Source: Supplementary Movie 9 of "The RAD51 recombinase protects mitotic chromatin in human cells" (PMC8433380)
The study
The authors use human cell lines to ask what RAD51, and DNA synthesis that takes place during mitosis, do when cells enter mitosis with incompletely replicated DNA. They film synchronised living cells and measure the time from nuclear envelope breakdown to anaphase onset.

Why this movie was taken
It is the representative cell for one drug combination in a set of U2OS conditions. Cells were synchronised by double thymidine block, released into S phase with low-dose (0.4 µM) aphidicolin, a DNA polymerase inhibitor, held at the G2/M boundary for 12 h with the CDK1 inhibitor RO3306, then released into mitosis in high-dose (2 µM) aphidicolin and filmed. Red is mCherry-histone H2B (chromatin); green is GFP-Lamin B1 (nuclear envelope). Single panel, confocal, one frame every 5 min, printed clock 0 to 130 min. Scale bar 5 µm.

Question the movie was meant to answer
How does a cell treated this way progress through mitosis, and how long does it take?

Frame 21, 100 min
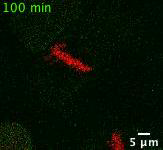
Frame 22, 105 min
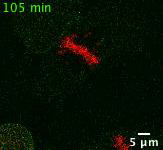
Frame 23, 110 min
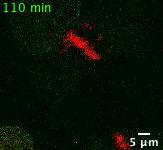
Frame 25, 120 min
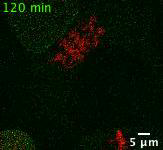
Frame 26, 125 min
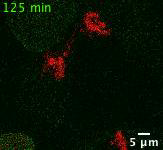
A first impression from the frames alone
Anaphase starts while chromatin is still off the plate toward both poles. Seen: H2B pieces lie off the plate at 105-115 min and are clear on both flanks by 110-115 min. They never rejoin a clean plate before the chromatin breaks up at 120 min and two masses appear at 125 min. Known: unattached kinetochores should restrain anaphase. Inference: either these pieces are attached and silent to the checkpoint (for example single chromatids after partial cohesion loss), or the checkpoint was weak, fading or overridden, or a few sisters separated about 10 min before the rest. The order is odd because the cell waited through about 90 min of good alignment and then divided when alignment looked worst.

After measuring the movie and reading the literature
Chromosomes leave the line shortly before cell division
In one cell with unfinished DNA replication, chromosomes stayed lined up for about 75 minutes, then pieces appeared off the line on both sides and the cell divided within 15 minutes without them visibly returning; early failure of the glue between sister chromosomes is the likeliest reason, but it was not tested and the focus moved at that moment.

What cannot be tested comes first. The film has no marker for cohesion, kinetochores or the checkpoint and no z-stack, so the cause is inferred from shape and timing. A population frequency cannot be had: each movie gives one cell.

What is seen, in one cell of one: a clean plate forms by 20 min and lasts, in the imaged plane, until about 95 min. Chromatin pieces then lie off it, upper right from 105 min and clearly on both flanks at 115 min, 22-28 SD above background. They are not seen to rejoin. Chromatin breaks up at 120 min, and two masses lie 23 um apart at 125 min, joined by a strand.

Several measurements limit this. Neighbouring nuclei brighten at 100-105 min, so focus moved just as the pieces appeared; it looks steady only from 110 to 115 min. The lower-left flank signal was as high at 60 min, when the plate was curved, and a faint peak lay off the plate at 75 min. The upper pieces speed up, to about 0.4 um/min, which partly favours staggered anaphase.

I put cohesion fatigue at about 50%: spindle pull parts some sisters during a long metaphase. Chromosomes hidden out of plane get 25%, and staggered anaphase 20%. A failing checkpoint has no direct support; the MPS1-inhibitor test in Fig. 5d was not done with mitotic aphidicolin.

Pieces precede separation in 2 of 6 movies: here and, more strongly and slowly, in Movie 7 (S-phase aphidicolin plus B02). Movies 5, 6, 8 and 12 show no sustained pieces. The two positives also had the longest metaphases, so treatment and time are confounded. Division within 10-15 min of the pieces is 1 of 6. Untreated Movie 4 was not opened.

The figures of this experiment, Fig. 5 and Supplementary Fig. 6, give timing, lagging chromosomes, bridges, micronuclei and death, not off-plate chromatin before anaphase. Text passages read do not describe it either.

The nearest paper, PMC6748914, already reports cohesion fatigue under aphidicolin, and PMC5732777 reports scattering in olaparib-treated U2OS. Published scattered cells mostly stay arrested for hours. The only thing left as new is the quick separation of this one cell. A z-stack with a centromere marker and cyclin B would decide it. This is a modest new case of a known kind.

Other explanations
(1) Whole chromosomes out of plane from 20 to 100 min that came back with the focus shift, about 25%. For: two upper-right pieces at 8.1-8.2 um at 15 min; neighbouring nuclei brighten at 100-105 min; no z-stack stated. Against: outward displacement at 110-115 min with roughly steady focus; pieces on both flanks. (2) Leading chromatids of an ordinary but staggered anaphase, about 20%. For: only 10-15 min precede break-up, and the upper peaks speed up from 0.1-0.2 um/min (105-110) to about 0.4 um/min (110-115). Against: the masses then reach 23.3 um apart by 125 min, about 1 um/min per side averaged from 115 min; a clear plate persists at 110-115 min. Peak identity between 5-min frames is assumed. (3) Weak or overridden checkpoint as sole cause, about 4%: untested. Fig. 5d shows that MPS1 inhibition shortens the delay after APH-S, but not in the APH-S + APH-M condition filmed here. (4) Noise or another cell, about 1%: the pieces are far above background and the neighbours seen are an interphase nucleus and a distant plate.

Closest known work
Nearest: PMC6748914 (passages opened): aphidicolin or hydroxyurea causes checkpoint-dependent arrest and WAPL-dependent cohesion fatigue; same drug and probable phenotype, but lethal doses, HT1080 spreads, and mainly death or slippage. PMC5732777 (passages opened): PARP inhibitors and other S-phase stallers cause anaphase delay and scattering after a correct plate; olaparib does so in U2OS; scattered cells were scored as failing anaphase. PMC3149067 (passages opened): scattering 44-360 min after NEBD in five treatments; cells persist for hours and exit without normal anaphase. PMC3492190 (passages opened): a few chromosomes leave first, then many; checkpoint re-engages. PMC5951908 (passages opened): no matching observation seen. Left as new: in one cell, two-mass separation 10-15 min after the first clear off-plate pieces, with S-phase plus mitotic aphidicolin. Search covered open PMC titles and abstracts only; Daum 2011 and other fatigue papers were not opened.

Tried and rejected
Noise or compression: rejected by far-field comparison and a positive control at 10-15 min. Duplicate frames: none (adjacent correlations 0.61-0.91). Saturation: at most 4 pixels at or above 250. Piece brightness as a test of single versus paired chromatids: unusable, as total signal changes with plane (138k at 10, 50k at 90, 86k at 115 min). Mirror pairing along the plate at 115 min: upper -3.8, -1.8, +3.6 um; lower -4.4, -4.2 um; inconclusive. Flank fractions between movies: not comparable, since plate thickness and gain differ (Movie 12 gives 0.12-0.14 with a clean plate). The detector also gave isolated one-frame peaks in 'clean' movies (Movie 5 frames 7 and 11; Movie 8 frame 19), so clean means no sustained pieces by eye and detector. Movie 6 was judged by eye only. Focus was not measured in the other movies.

